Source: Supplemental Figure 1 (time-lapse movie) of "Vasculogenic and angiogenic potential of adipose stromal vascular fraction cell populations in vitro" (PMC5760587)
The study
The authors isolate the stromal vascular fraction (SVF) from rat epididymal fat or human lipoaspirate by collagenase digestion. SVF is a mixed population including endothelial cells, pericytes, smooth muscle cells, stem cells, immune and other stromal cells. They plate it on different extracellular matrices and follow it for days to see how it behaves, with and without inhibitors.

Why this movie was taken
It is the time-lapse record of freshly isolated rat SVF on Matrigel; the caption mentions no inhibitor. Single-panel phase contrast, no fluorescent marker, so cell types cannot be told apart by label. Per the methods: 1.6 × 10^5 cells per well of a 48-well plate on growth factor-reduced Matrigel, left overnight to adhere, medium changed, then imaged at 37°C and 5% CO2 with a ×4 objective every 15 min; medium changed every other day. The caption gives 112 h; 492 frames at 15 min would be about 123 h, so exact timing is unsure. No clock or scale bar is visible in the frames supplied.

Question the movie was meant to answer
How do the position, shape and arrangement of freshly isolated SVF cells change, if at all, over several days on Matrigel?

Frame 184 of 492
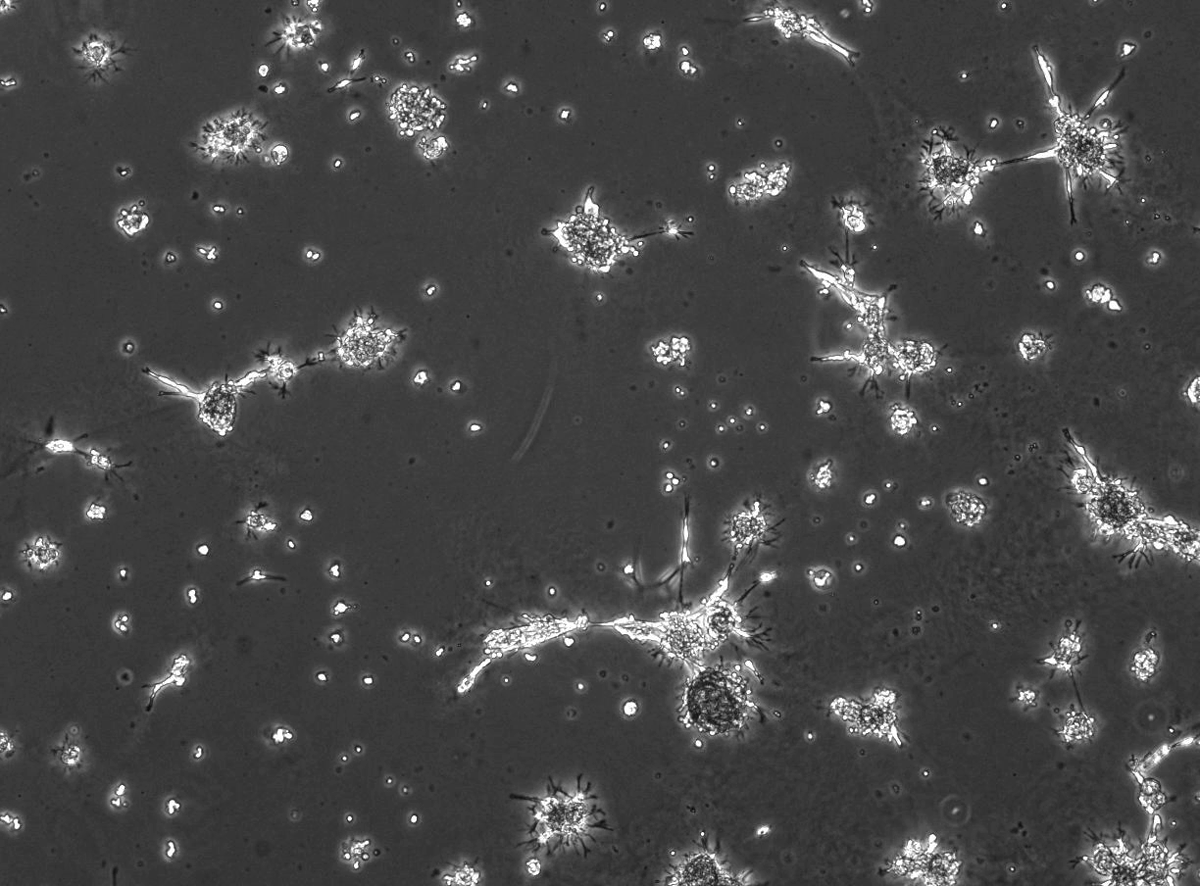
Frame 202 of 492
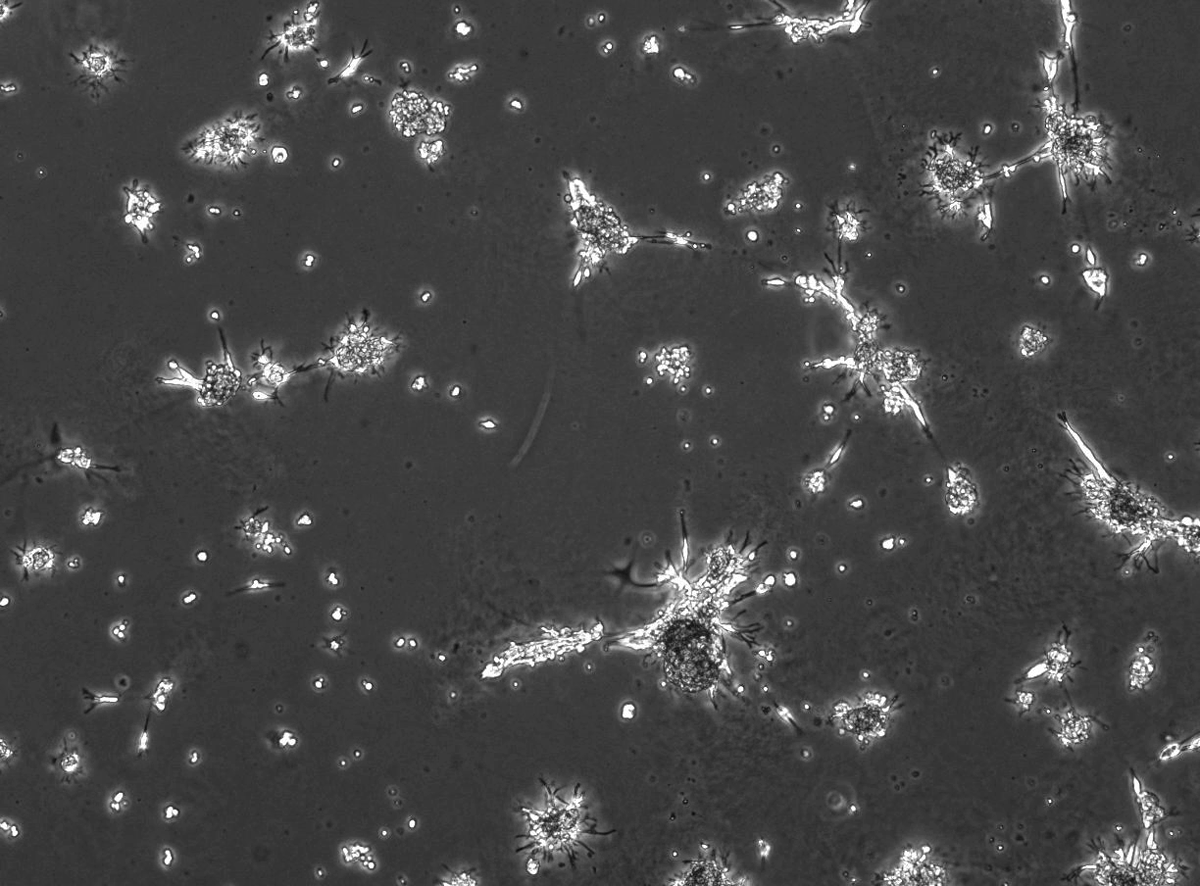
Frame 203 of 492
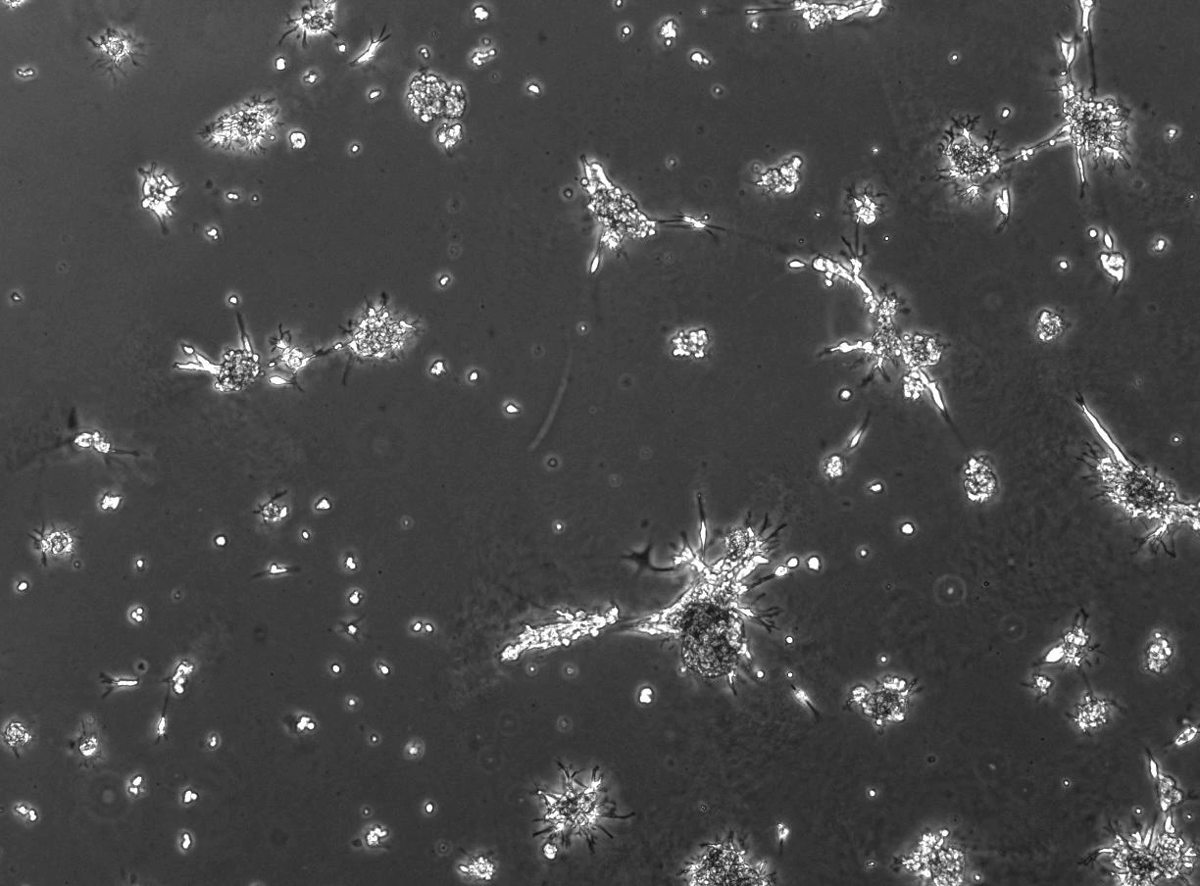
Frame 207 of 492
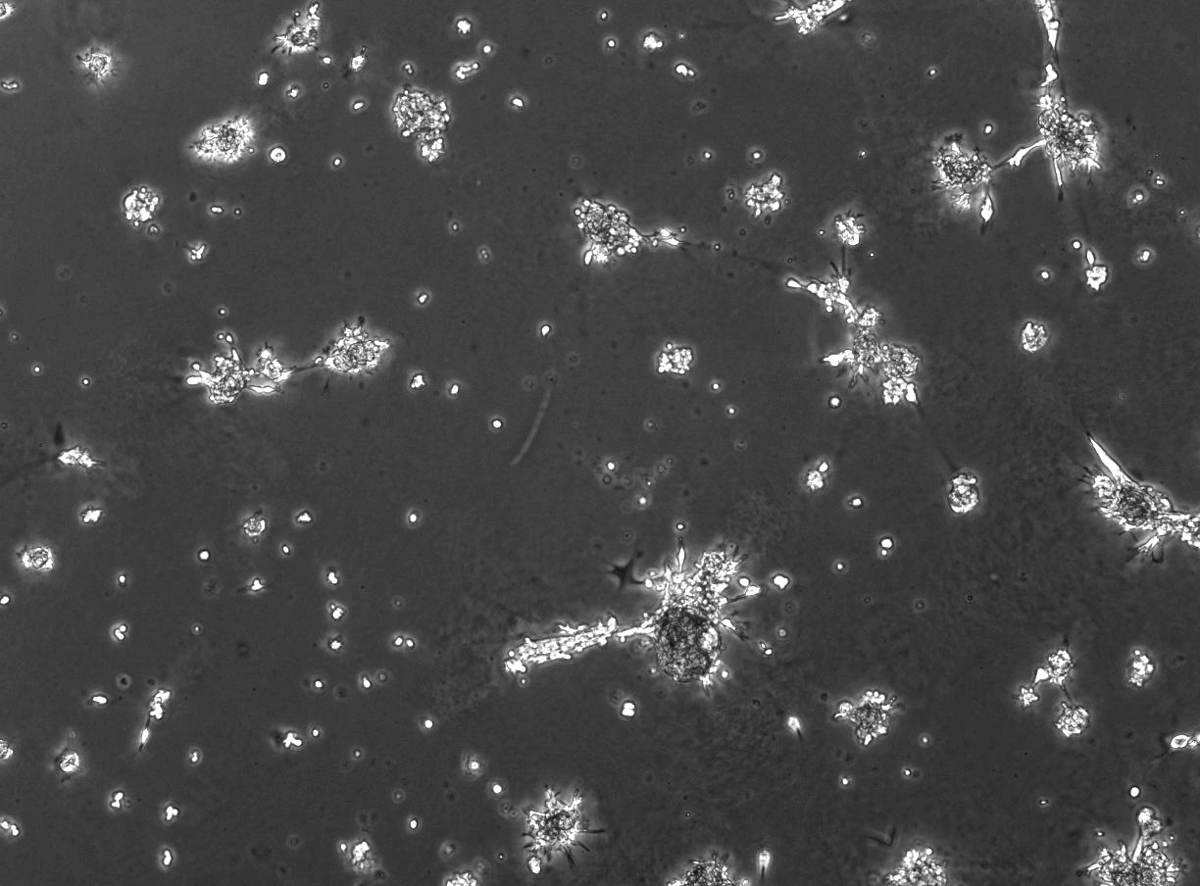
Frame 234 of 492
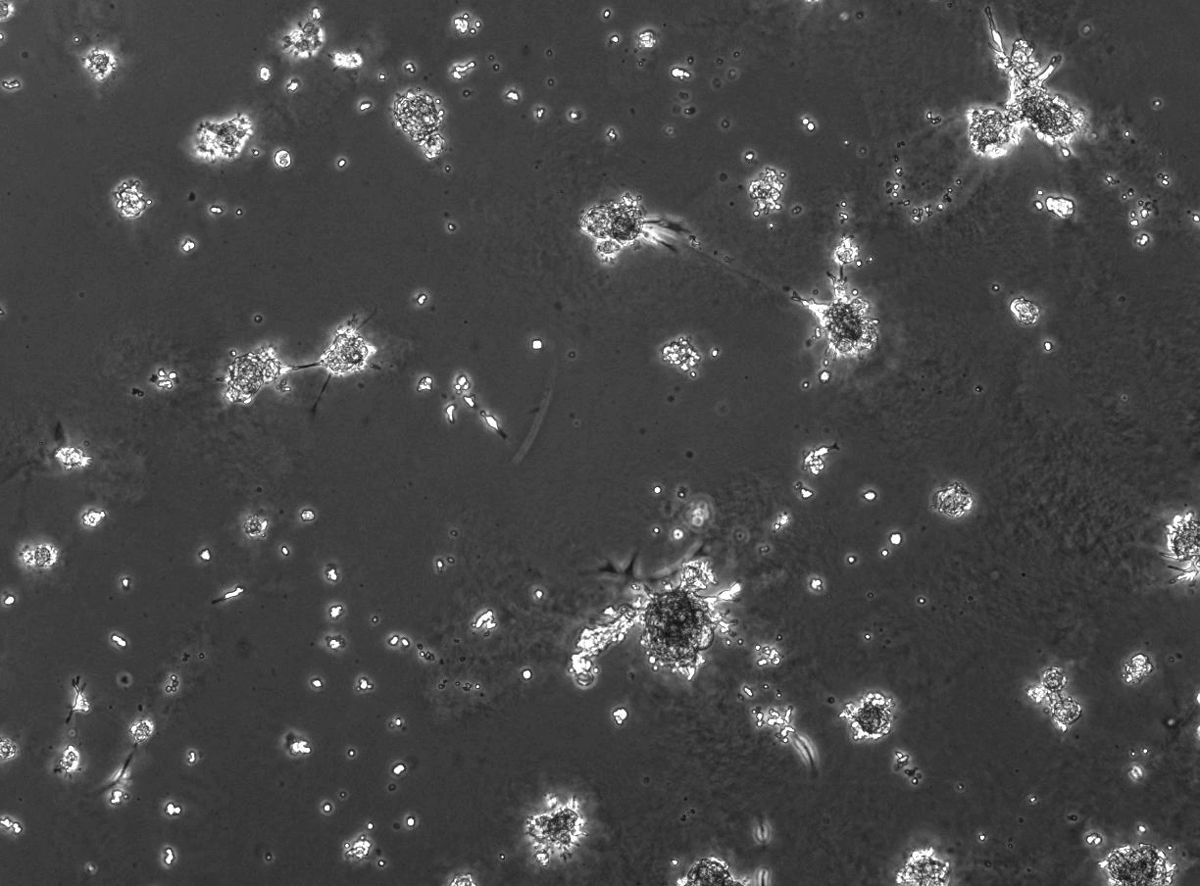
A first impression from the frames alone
Unconnected clumps withdraw protrusions together after a handling event. Seen: loose cells vanish and the field jumps between frames 202 and 203. By frame 207 radial processes have shortened around clumps that do not touch. Inference: a shared cue (cooling, shear, or contractile lipids or serum in fresh medium) probably raised RhoA/ROCK contractility or weakened adhesion. The background reports medium changes but no such collapse. It splits the movie into a bright-sprout phase before and a flat-cell phase after, so a routine feed may reset the system and confound inhibitor comparisons.

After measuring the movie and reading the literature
Cell clumps pull in spikes after plate handling
In one movie of fat-derived cells, 12 of 14 tracked clumps or cells lost over 40% of their fine spikes within about an hour of the plate apparently being taken out and put back, probably for feeding, at a time between those the study counted.

What is missing comes first: this is one handling event in one well, with no mock handling, no other movie and no repeat feed. The collapse is measured; its cause and mechanism are not tested.

Clumps of freshly isolated rat fat stromal cells on Matrigel spend the first two days of this movie growing fine dark spikes and bright multicellular arms. The first reader noticed that separate clumps lost their spikes together around frames 202-211. That is real.

At frame 203 the field jumps by about 23 pixels and the lighting changes, then settles. The only similar episode is at frames 1-4, just after loading. The plate was very probably taken out and returned. The time, about 50.5 h into imaging, matches the every-other-day medium change in Methods, but exchange of medium is inferred.

Dark thin structures across the whole field then fall from about 7,800 pixels to 4,021 by frame 207. The before/after ratio of 0.61 is far below anything else in frames 120-440, where the minimum is 0.85. With each region re-registered locally, 12 of 14 fall below 60% of baseline; one spindle cell and one large clump do not. Isolated cells stay equally sharp, and spikes visibly shorten. All five isolated spiky clumps keep at least 80% of their signal in the first frame after handling and lose it over the next two to four, on all sides. That favours active retraction over tearing. Against a pure delay, about a quarter of the whole-field signal is already gone at frame 203, and two regions lose about 40% at once. There is also a partial rebound by frame 212. Serum lipids fit, since S1P collapses neurites within 30 minutes, but so do cooling, pH and flow. RhoA/ROCK was not measured.

Parts of the first account are too strong. Wash-off of loose cells is not established. Flat cells exist before the event and bright sprouts later, so it does not cleanly divide two phases. No handling or collapse is seen near frame 395.

The paper, all five figures viewed, does not report the collapse. Figure 2 uses this field; by eye its 60 h and 112 h panels match frames about 175 and 380, so the collapse near 67 h falls between them. The paper attributes the fall in control tip-cell clusters over that interval to vessel joining. A feed effect is an unconsidered alternative, but a weak one: six of 15 regions were back at baseline about a day later, and controls were presumably fed too.

Process retraction after serum lipids is known; I found no report of it in this assay. The practical message is a caution about timing counts relative to plate handling.

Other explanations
1. Focus or lighting hides thin processes: about 0.03. Sharpness equal, shortening visible.
2. Misregistration: about 0.01. Same result with local re-registration and with no registration.
3. Flow breaks spikes: about 0.15. Would be immediate and probably one-sided; most regions lag and all quadrants lose. The immediate loss in 2 of 14 regions leaves room for some breakage.
4. Cooling/re-warming (microtubules, softer Matrigel): about 0.3 as the trigger. Fits delay and the settling field; untested.
5. Contractile serum factors: about 0.3 as the trigger. Time course fits S1P-induced neurite retraction within 30 min (PMC5641356); untested. The rest of the trigger weight: pH/CO2, dilution of conditioned factors, flow sensing, or a mixture.
6. Coincident developmental switch: about 0.08. The largest drop in frames 120-440 coincides with the only handling event, after 9 h of growth, but one coincidence cannot be excluded.
(Weights 1, 2, 3, 6 are for the whole observation; 4 and 5 are shares within a handling-caused response.)

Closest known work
Nearest opened: PMC5641356 (passages): S1P makes neurites retract and growth cones collapse within 30 min, associated with RhoA/ROCK. Same: fast, population-wide withdrawal of fine processes. Different: neurons, purified lipid, cause tested. 
PMC4432390 (passages): growth-factor-stimulated protrusion followed by myosin-dependent retraction; population-wide response to an addition, but epithelial lamellipodia over minutes. 
PMC5760587 (opened): source; same field, retraction not mentioned. 
Openings only, not read: PMC4945839 (LPA or serum on rat mesentery vessels, identity not acute retraction); PMC10059686 (sprouts retract after SUN1 loss). 
Left as new: only the documentation, in one well, that tip-like processes of SVF clumps on Matrigel collapse around a plate-handling event that the published time points step over. Ten searches gave no such report; word matching in open papers cannot prove absence.

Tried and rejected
Fixed-position sharpness suggested defocus; rejected because the cells had left their boxes, replaced by per-frame detection. Misregistration tested and rejected. Second handling event near 395 sought by shift, whole-field ratio and inspection: none. Loose-cell wash-off: not established. r90 process length unstable once few pixels remained or neighbours entered, so area used. One-sided loss: not seen, though the north-east quadrant halved first at frame 203. A check gave no output.

